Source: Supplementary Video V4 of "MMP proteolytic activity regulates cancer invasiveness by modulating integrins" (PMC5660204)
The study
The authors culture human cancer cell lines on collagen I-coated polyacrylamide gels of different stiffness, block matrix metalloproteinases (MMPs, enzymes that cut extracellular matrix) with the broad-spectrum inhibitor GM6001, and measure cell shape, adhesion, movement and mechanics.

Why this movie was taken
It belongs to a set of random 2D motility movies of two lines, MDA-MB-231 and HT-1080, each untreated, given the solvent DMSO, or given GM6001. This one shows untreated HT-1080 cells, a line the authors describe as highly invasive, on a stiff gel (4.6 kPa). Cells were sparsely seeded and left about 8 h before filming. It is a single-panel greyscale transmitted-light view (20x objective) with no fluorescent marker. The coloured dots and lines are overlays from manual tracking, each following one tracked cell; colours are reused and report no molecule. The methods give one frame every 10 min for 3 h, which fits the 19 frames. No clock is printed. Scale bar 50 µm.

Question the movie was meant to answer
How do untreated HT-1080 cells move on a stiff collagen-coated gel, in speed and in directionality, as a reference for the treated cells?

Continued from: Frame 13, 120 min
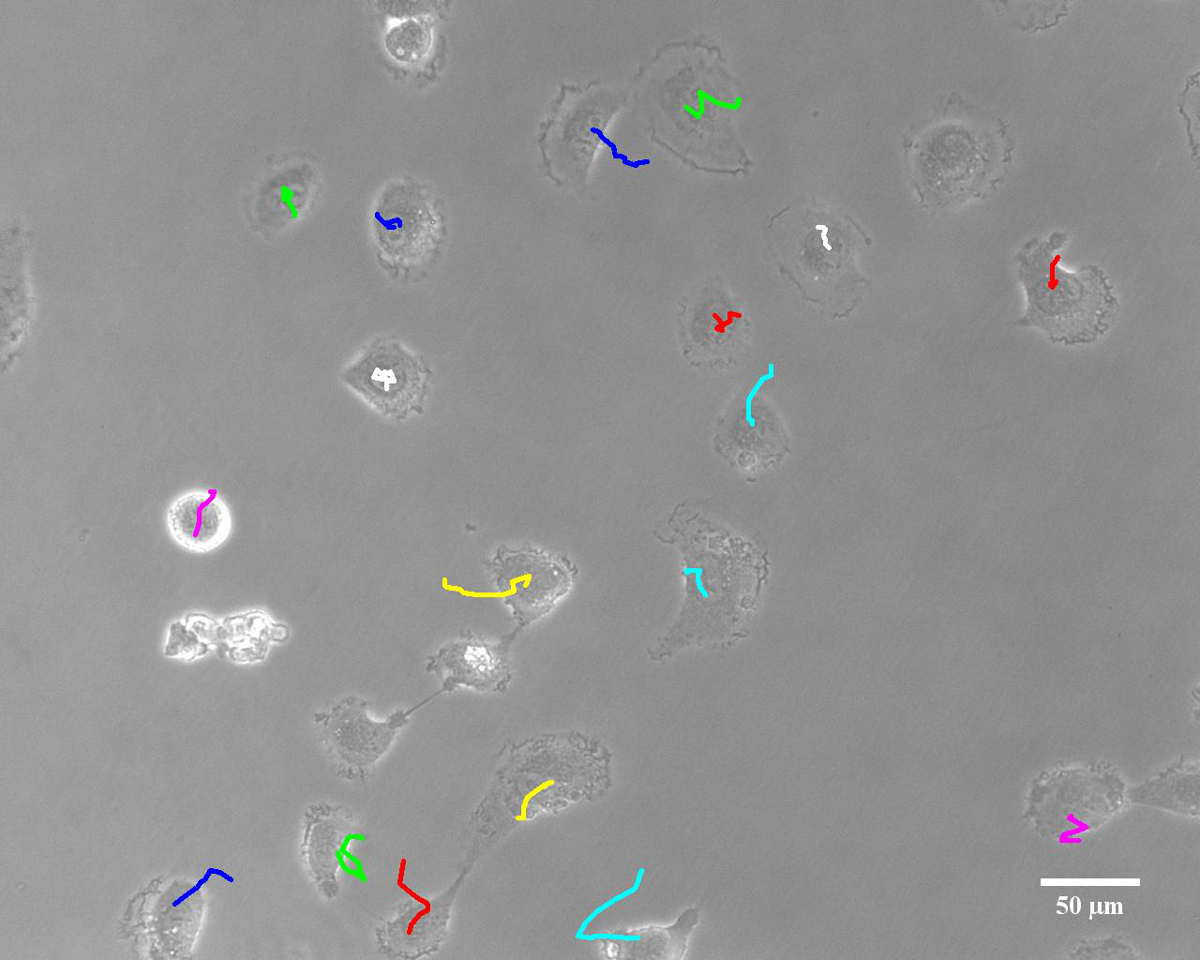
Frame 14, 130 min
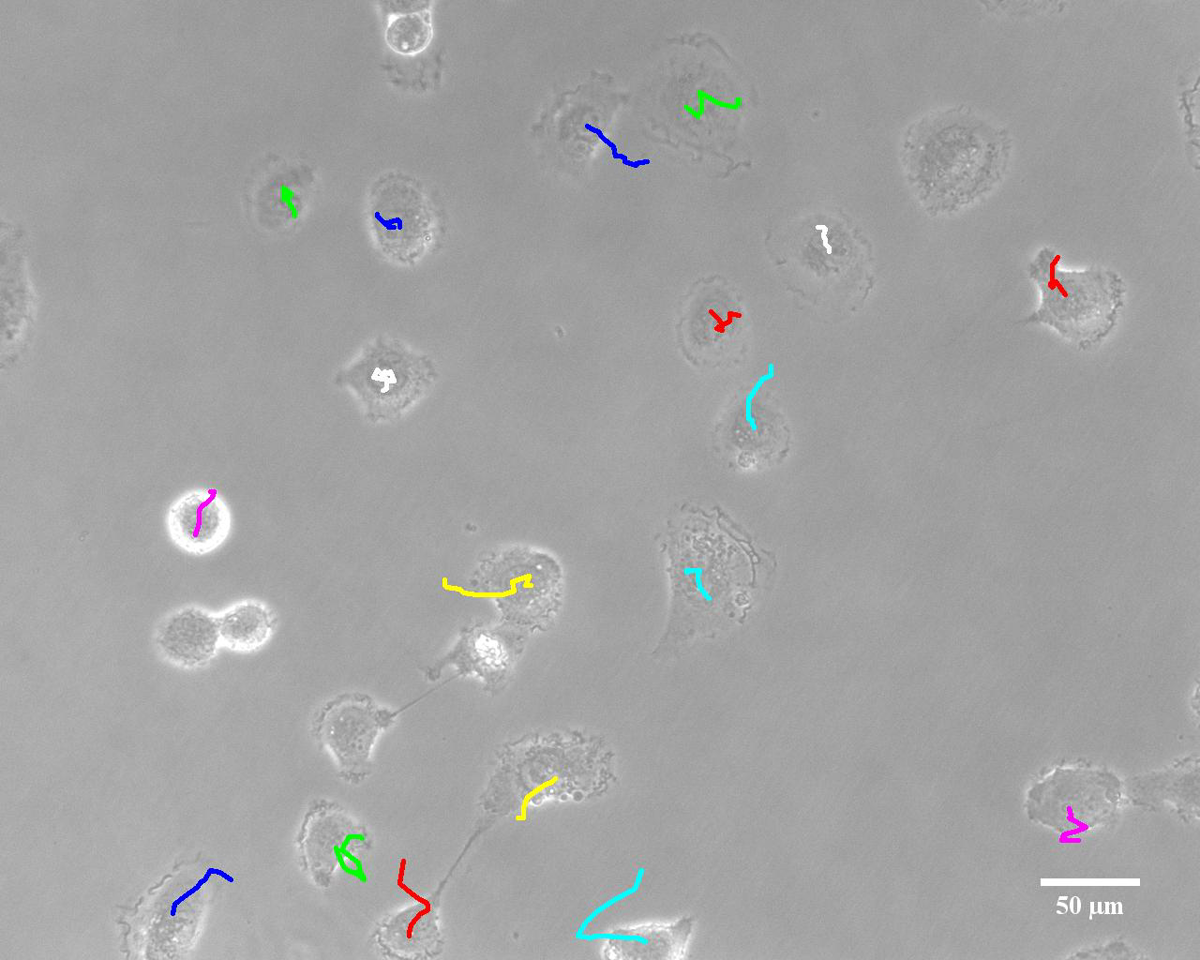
The lower left HT-1080 pair is now almost certainly completing cytokinesis. The lobed, blebbing halves have become two smooth, rounded bodies, each roughly 30 µm across, still joined at a narrow neck. That speaks against apoptotic blebbing, in which I would expect further fragmentation. The blebs vanished within 10 min, probably as the cortex regained control over pressure. The dimmer left daughter seems to be flattening already, so re-adhesion may precede final separation. The upper sphere remains undivided.

Among crawling cells, tension stretches old links. The upper cell of the bright pair broadens its contact with the fan above it, and its strand to the lower cell lengthens from about 30 to 44 µm. The vacuolated cell's tail also stretches into a longer, thinner strand. The lower-right pair's neck widens again, so that narrowing was not a step toward separation.

The right-hand cell with two rear points advances several µm toward its ruffled side, its concave rear following: true, if brief, polarised movement.

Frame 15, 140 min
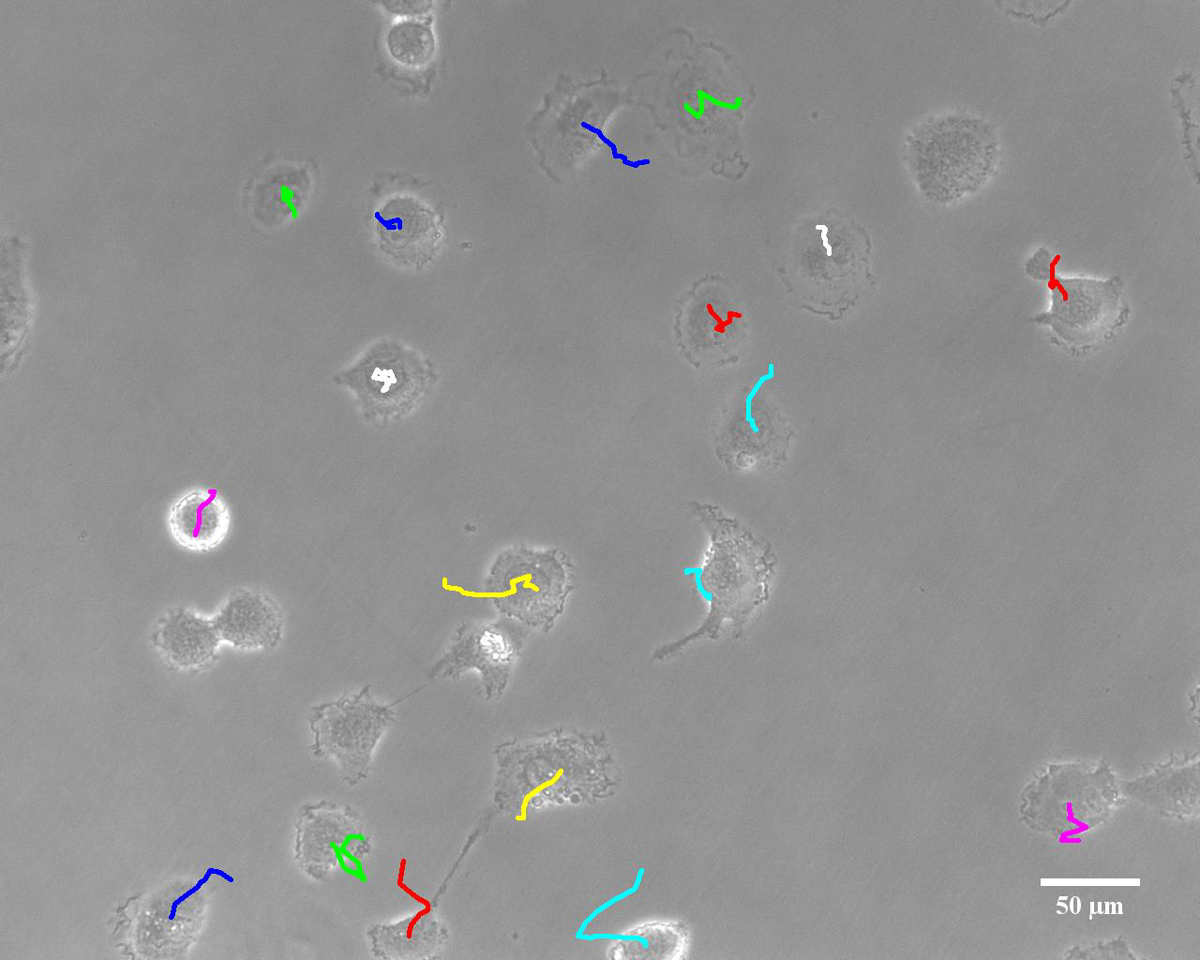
The lower left division is now well supported: both HT-1080 daughters lose their bright, rounded profile and spread ruffled margins while still joined by a neck. Re-spreading of both halves within 20 min of the lobed stage meets the test I set against apoptosis, and shows that adhesion resumes before separation. The top-edge daughter also dims and flattens. The upper left sphere remains undivided.

Among crawling cells, the former crescent to the right of the fan collapses one flank by roughly 20 µm, leaving a bright concave rear and a tail. Its ruffled front barely moves and its track adds almost nothing, so release again reshapes a cell without carrying it forward. The right-hand cell with two rear points likewise narrows one point to a thin neck with little frontal gain, so its polarised advance has slowed.

The bright pair's strand is fainter and shorter, probably losing tension. The first rounded cell, which had flattened, draws in its thin ruffled margin by about 5 µm; this could be a step toward rounding again or a failure to stay spread.

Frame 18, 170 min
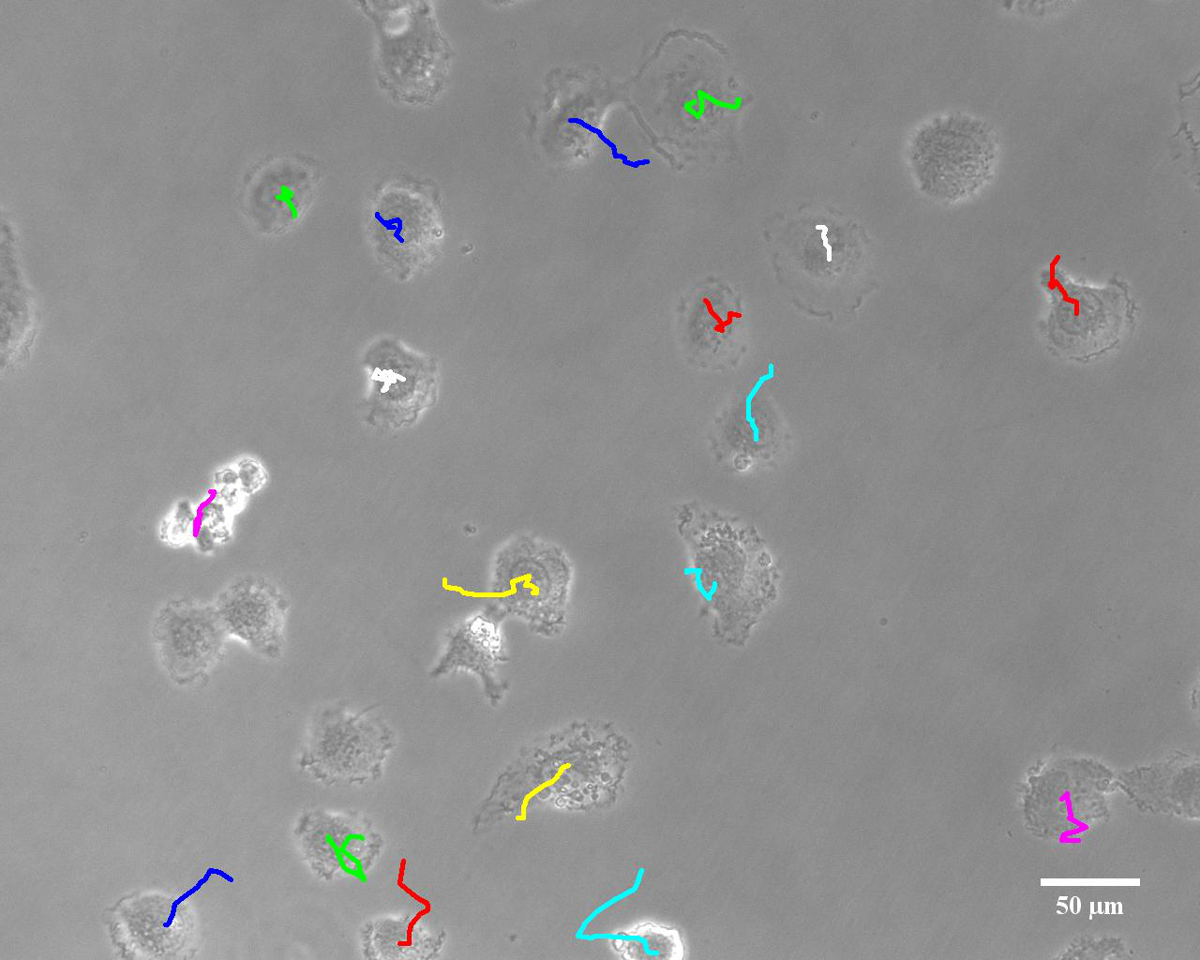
The upper left HT-1080 sphere leaves its rounded state between 150 and 160 min, becoming two joined, blebbing lobes. Its roughly 70 min of prior rounding and the axial lengthening from about 59 to 66 µm fit cytokinesis, like its neighbour below. But that neighbour's blebs smoothed within 10 min, while these persist and look more fragmented at 170 min, so apoptosis or a faulty division remains possible. The lower daughters keep spreading and now meet along a broader contact.

Among crawling cells, the stretched links give way. The vacuolated cell's strand is gone by 150 min, leaving a tapered rear opposite a ruffled front that gains only about 7 µm. The bright pair's strand breaks by 160 min, leaving a faint stub on the lower cell, which becomes a ruffled disc without polarity. The lower-right pair's neck thins to a thread at 150–160 min but holds. The former crescent drops most of its tail by 160 min, then ruffles along its former rear, so that polarity was transient. The right-hand cell pulls in its rear neck and advances nearly 10 µm, resuming polarised movement.

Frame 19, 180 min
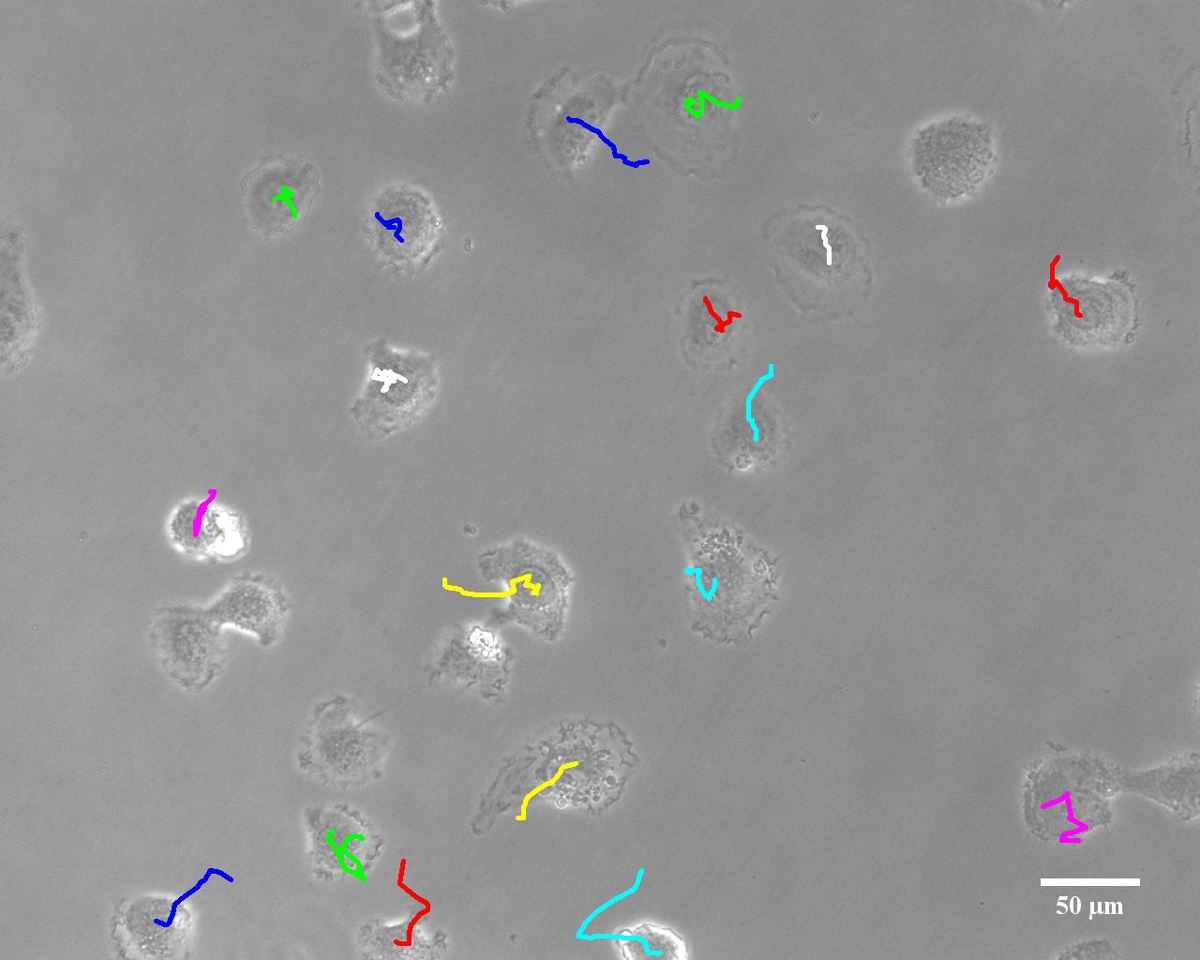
The upper left HT-1080 cell draws its scattered lobes into a compact two-part body, about 42 µm across instead of nearly 70. Recovery of a smooth outline argues against the ongoing fragmentation I feared. Two daughters pressed together would fit, but so would furrow regression, so successful division remains unproven. Its dividing neighbour's daughters pull slightly apart: their broad contact narrows to a neck ending in a bright concave edge, suggesting opposed traction.

Polarity stays short-lived. The right-hand cell absorbs its rear point and becomes a ruffled disc, while the fan and the bright cell still joined beneath it swap shapes: the fan gains a concave flank as the bright cell fills in its own. The lower-right track jumps about 11 µm though its cell outline barely shifts.

Over 3 h, even the farthest tracked cells end only about 40–48 µm from their starts, and several end within 15 µm. Directionality differs from cell to cell: net distance divided by path runs from about 0.2 to 0.8, with most cells near the middle. The untreated baseline is therefore vigorous protrusion and release with slow travel of very uneven persistence.

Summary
HT-1080 cells attach to collagen, push out ruffles and pull adherent areas free, probably through integrins, actin and myosin II; none of these is labelled. Over 3 h, release outpaces advance. By 20–50 min cells drop tails and flanks of 20–40 µm, producing fans, crescents and tapered rears, but many re-spread without keeping a front. The spindle that becomes a fan at 50 min is a ruffled disc by 140 min.

Links between cells stretch and break throughout (20, 50, 80 and 150–160 min), which suggests that neighbours pull on each other. New contacts also form, as in the three-cell lower cluster by 30 min and between two top cells by 90 min.

Several cells leave migration to round up. The top-edge sphere, round at 40 min, has divided by 100 min. The lower left sphere, which began as the four-cornered cell, divides at 120–130 min, and its daughters re-spread by 140 min, still joined. The upper left sphere becomes two-lobed at 160 min and compact at 180 min, with its outcome unresolved. The first rounded cell flattens without dividing. By 180 min far fewer cells are elongated.

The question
Partly answered. Untreated cells move slowly and unevenly. In 16 of the 18 tracks, start-to-end distance runs from about 9 to 48 µm (roughly 3–16 µm/h net, median about 10). Path lengths are at least 34–104 µm (roughly 11–35 µm/h, median about 20); overlapping track segments hide some steps. Directionality, net over path, runs from about 0.2 to 0.8, median about 0.5. The vacuolated cell of the lower cluster (41 µm) and the tapered cell near the top (45 µm) travel fairly straight. The bottom cell reverses by 110 min, and the lower cluster's left cell loops back to within 14 µm of its start. The 50, 110 and 180 min frames show this best.

Some marks lie outside their cells, fixed debris drifts about 6–7 µm over the movie, and at least one tracked cell rounds up, all of which blur the averages. This movie alone cannot show effects of stiffness or MMPs.

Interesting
First, this field loses elongation: spindles at 0 min give way mostly to discs by 110–180 min. The DMSO movie of the same line still shows elongated cells and crescents at 180 min, so the loss is not general to HT-1080 cells filmed this way. It could mean falling polarity, rounding around division, or stress from light, temperature or pH in this dish. I am fairly sure of the trend here, though cell numbers are small, but not of its cause. Measuring aspect ratio over time in several fields, with less light and in stage-controlled and unfilmed dishes, would test it.

Second, the first rounded cell flattens undivided by 110 min, then has lost its thin ruffled margin by 140 min and is a compact dome at 180 min. Mitotic slippage or incomplete spreading could explain this. The sequence is clear, but its meaning is uncertain. Imaging histone and membrane reporters for longer would separate these.

Third, some cells change shape as a link to a neighbour breaks: the long top cell pulls in its tail at 40–50 min, and the long right-hand cell becomes a disc by 110 min after losing its upper link. The upper pair is a counter-example, since its larger cell was already polarised while bridged and kept that shape after separation at 20 min. Tethers may store tension that shapes cells, but the movie does not show which comes first. Laser-cutting links during traction force microscopy, with and without myosin inhibition, would test it.

